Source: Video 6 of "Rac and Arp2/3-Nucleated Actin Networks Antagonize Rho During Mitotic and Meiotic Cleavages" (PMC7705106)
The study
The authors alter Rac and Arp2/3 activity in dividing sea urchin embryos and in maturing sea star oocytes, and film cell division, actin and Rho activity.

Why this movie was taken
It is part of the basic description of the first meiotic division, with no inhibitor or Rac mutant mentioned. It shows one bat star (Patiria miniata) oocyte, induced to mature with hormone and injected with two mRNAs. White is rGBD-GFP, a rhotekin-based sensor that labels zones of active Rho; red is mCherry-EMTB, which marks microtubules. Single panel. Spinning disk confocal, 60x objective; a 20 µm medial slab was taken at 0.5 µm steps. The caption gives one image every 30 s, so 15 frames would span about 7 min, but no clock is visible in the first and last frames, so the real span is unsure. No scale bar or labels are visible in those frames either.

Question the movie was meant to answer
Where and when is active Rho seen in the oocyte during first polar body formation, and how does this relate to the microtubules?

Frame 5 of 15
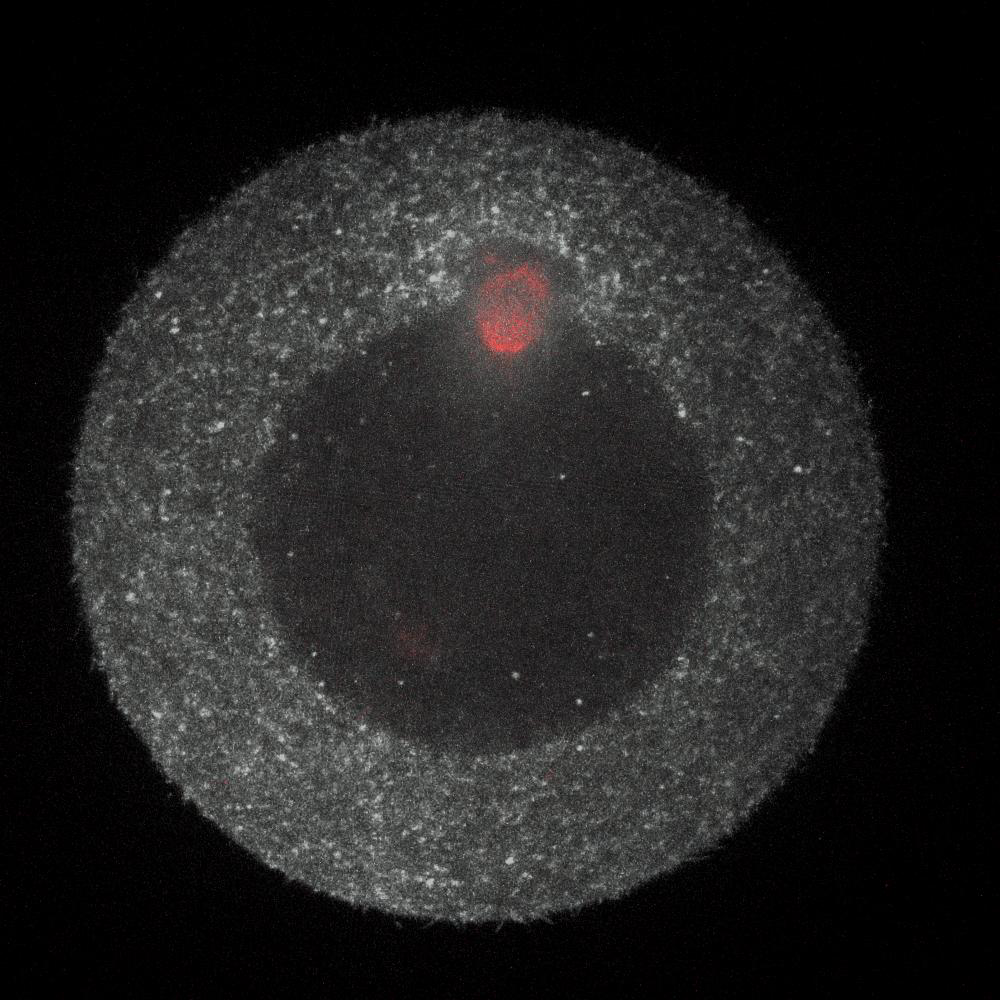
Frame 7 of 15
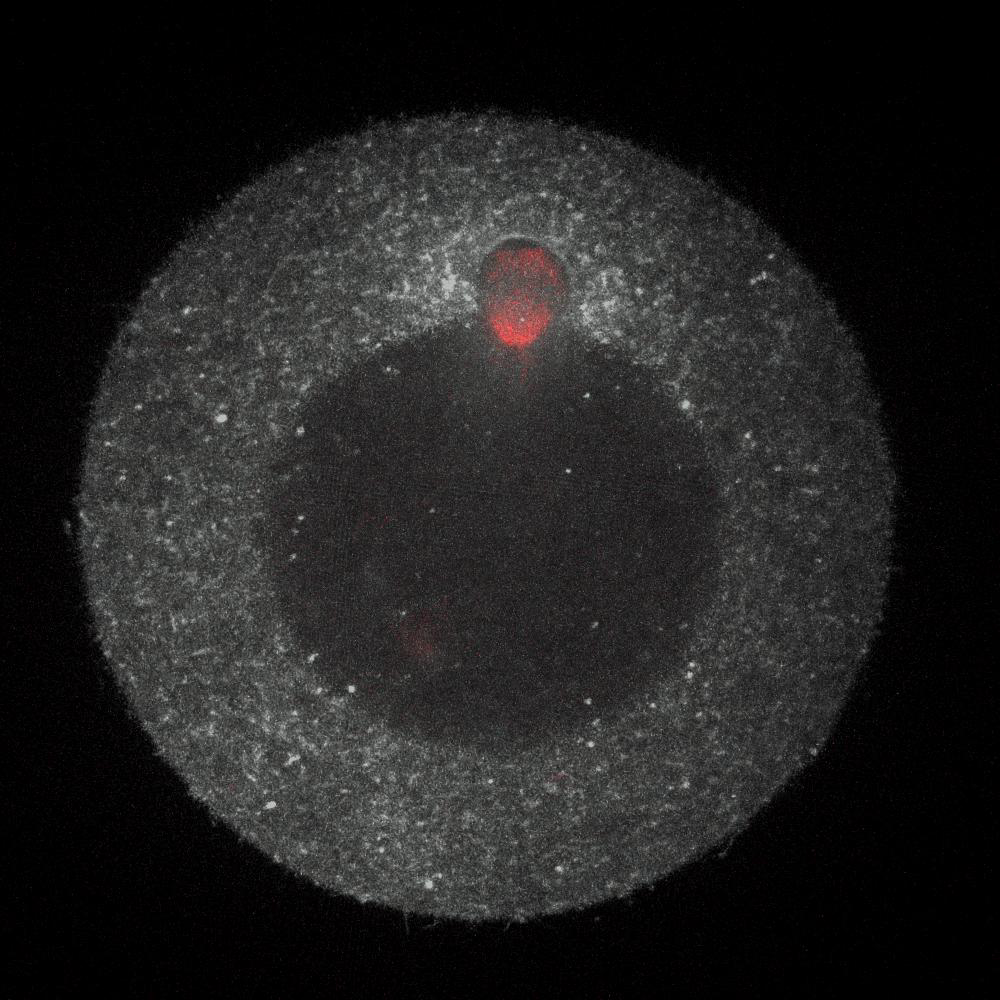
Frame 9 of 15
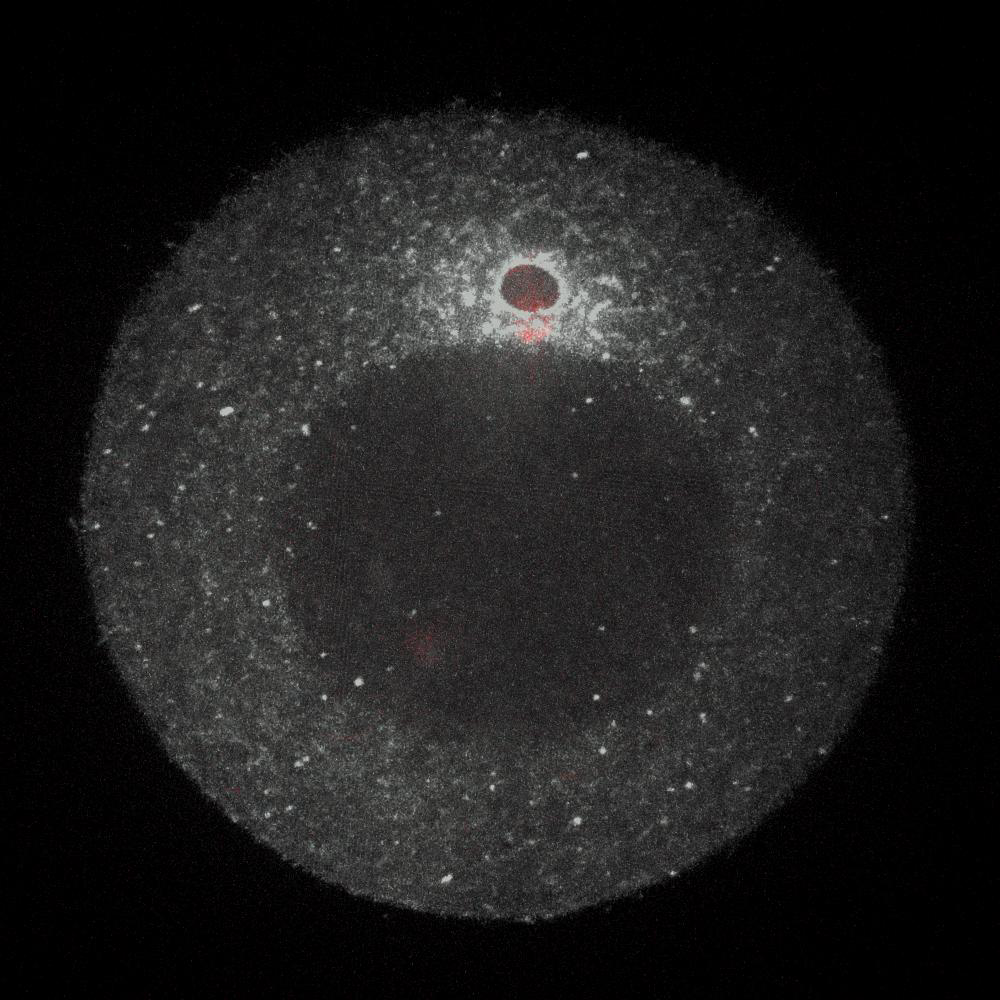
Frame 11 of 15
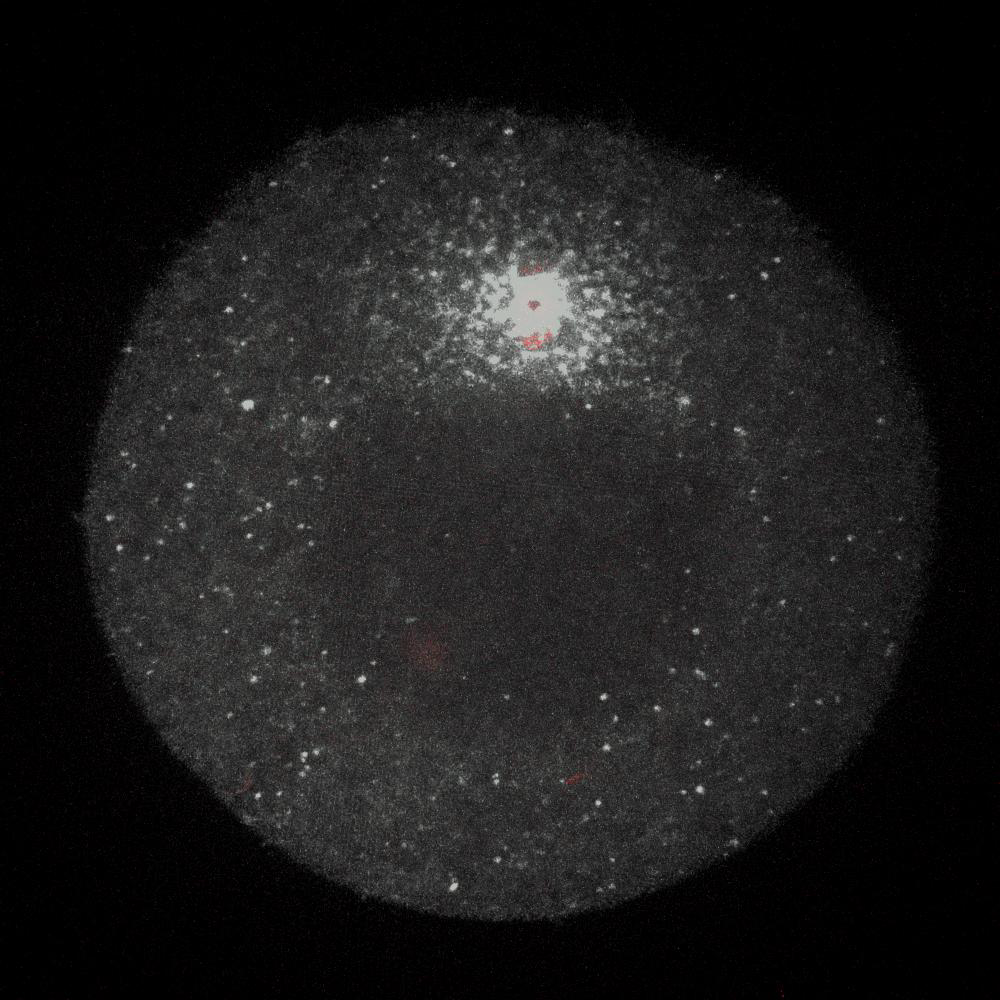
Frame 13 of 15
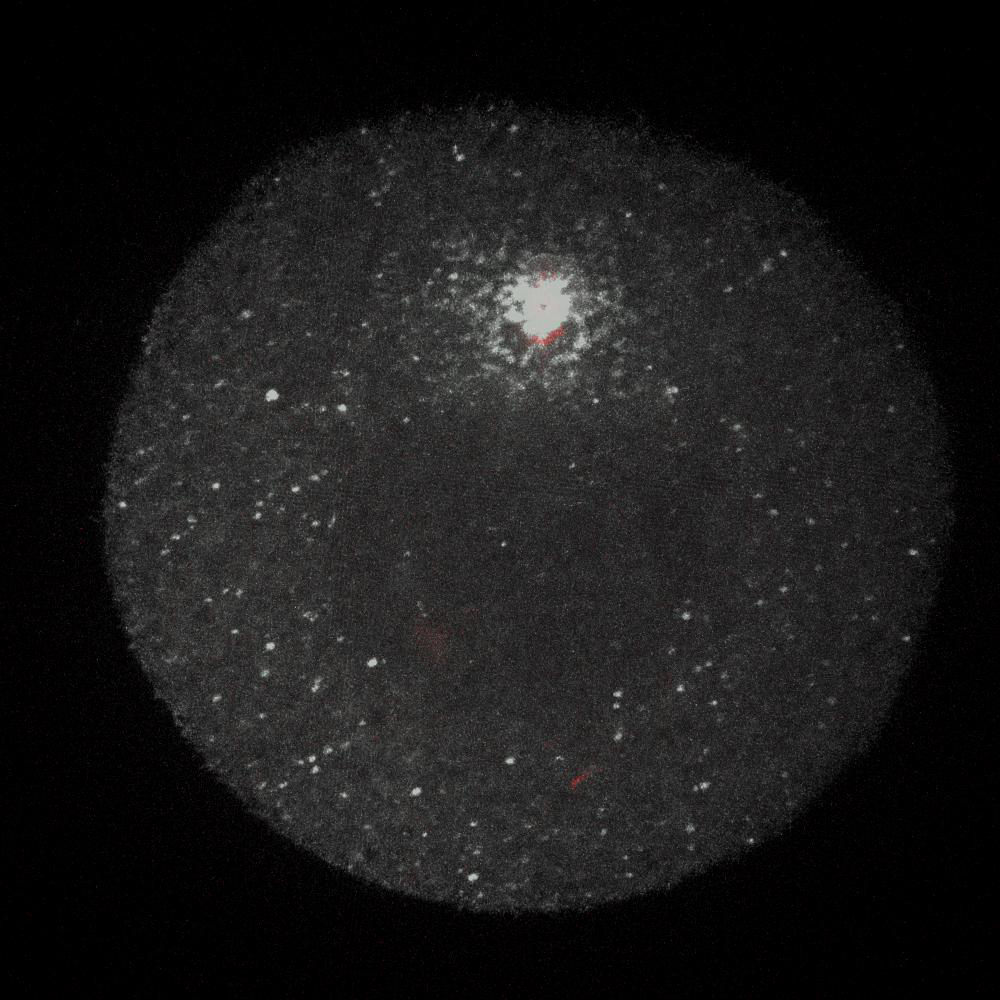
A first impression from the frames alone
The collar opening seems to close mainly from its polar body side. Seen in frames: across the oblique view the opening narrows fairly symmetrically side to side. Along the spindle axis, its outer edge advances inward while its oocyte-side edge stays almost in place. The lower border is incomplete in frame 8, so frames 9-11 are the safest. Inference: the ring may constrict unequally, or slide from the cap's margin down to its base as it closes. One-sided ring closure is known in other cells, but a tilted ring plane could produce the same picture.

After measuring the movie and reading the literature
Ring closes one-sidedly in view; cause untested
In one sea star egg the hole in the ring of active Rho seems to close from its outer side; much of this goes away when movement of the nearby spindle is subtracted, and the flat movies cannot show whether the ring itself closes unevenly.

The test that would decide this, closure speed in the ring's own plane, cannot be run: the movies are flat projections. What follows rests on one oocyte and three frames.

As the first polar body of this sea star oocyte is pinched off, active Rho forms a bright collar round a dark opening. The first reader saw the opening close from its outer side, and that is in the pixels: between frames 9 and 11 the outer edge advances 36.8 px and the oocyte-side edge 2.7 px, at any of three thresholds. Frame 8 is open below and frame 12 nearly shut. Drift of the whole cell is sideways.

The cause is less clear. The oocyte-side microtubules move 8.5 px in the same direction. Subtracting that leaves 28.3 against 11.2 px, and makes left and right nearly equal, but an asymmetry stays, and it is larger, 31.8 against 7.7, if the lower edge of the same clump is used. So the correction reduces the effect and does not remove it.

The nearest repeat, actin in Movie S5, cuts both ways. In the image its oocyte-side edge moves more; relative to the distal microtubules the first interval looks like S6. It is neither a repeat nor a refutation. The supplied S7 is a copy of S6.

What both oblique oocytes show, 2 of 2, is that the distal microtubules begin within the opening or cap and end outside the collar. A ring that moves along the spindle while closing would do this, and in a tilted view would shift both edges the same way. Worm oocyte rings are known to pass the outer pole and constrict midway. I therefore favour axial movement of a tilted ring, at about 60%, as an inference. The steady shape of the S6 opening fits, but the S5 opening flattens from 0.84 to 0.66.

A recoil of the animal pole was a further candidate. It shortens the cell in 2 of 3 side-view controls, S13 DMSO and S10 wild-type Rac; the third, S8 DMSO, mainly drifts, and the S6 outline shows no recoil. I do not claim it for S6.

The paper shows the opening in Fig 4A and a ring in its model, Fig 6B, without measuring closure direction. True off-centre closure stays possible: I give it about 20%, and about 15% that it is specifically faster on the outer side. The original z-stack, or oocytes with the animal pole facing the objective, would settle it.

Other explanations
(1) Truly eccentric closure in the ring plane, about 20%: for, residual asymmetry in S6 and the S5 first interval in the distal-clump frame; against, S6 sides are near equal after correction and the second S6 interval is near even. (2) Projection or slab clipping, about 12%: for, missing lower border in frame 8; against, bright collar continues below the hole in frames 9-11 (G about 160-180 at y=320-330). (3) Change of ring tilt or cap bulging over the far rim, about 6%: S5 aspect changes; S6 aspect does not. (4) Threshold, saturation or drift artefact, about 2%: three thresholds agree, drift is sideways.

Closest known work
Nearest: PMC7571700 (opened in part): C. elegans oocyte ring forms distal to both poles, ingresses past the membrane-proximal pole and one chromosome set, then constricts midway. Same ring-versus-spindle movement; left as new here is only a similar-looking movement of Rho and actin collars in two bat star oocytes. PMC10709429 (opened in part): asymmetric closure measured in 4D in worm zygotes, mitotic. PMC10569601 (opened in part): end-on views of worm meiotic rings, no eccentricity measure seen. PMC6264906 (opened in part): starfish contraction-wave surface motion, symmetric about the animal-vegetal axis, with animal-pole deformation. PMC9206115 (opened in part): RGA-3/4 in the P. miniata polar body furrow, no edge kinetics seen. PMC12013513 not opened (search text only).

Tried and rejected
Dropped after the check: S5 as a clean counterexample (reverses in the image frame but not relative to the distal clump); animal-pole recoil as a shown cause in S6 (no recoil in its outline; S8 mainly drift). Also rejected: frame 8 full-ellipse fit (open border); patch phase correlation (errors too large); distal clump as reference in S6 frames 9-10 (hidden); S5 oocyte-side clump (22-46 pixels in frames 6-8); S7 as repeat (duplicate).

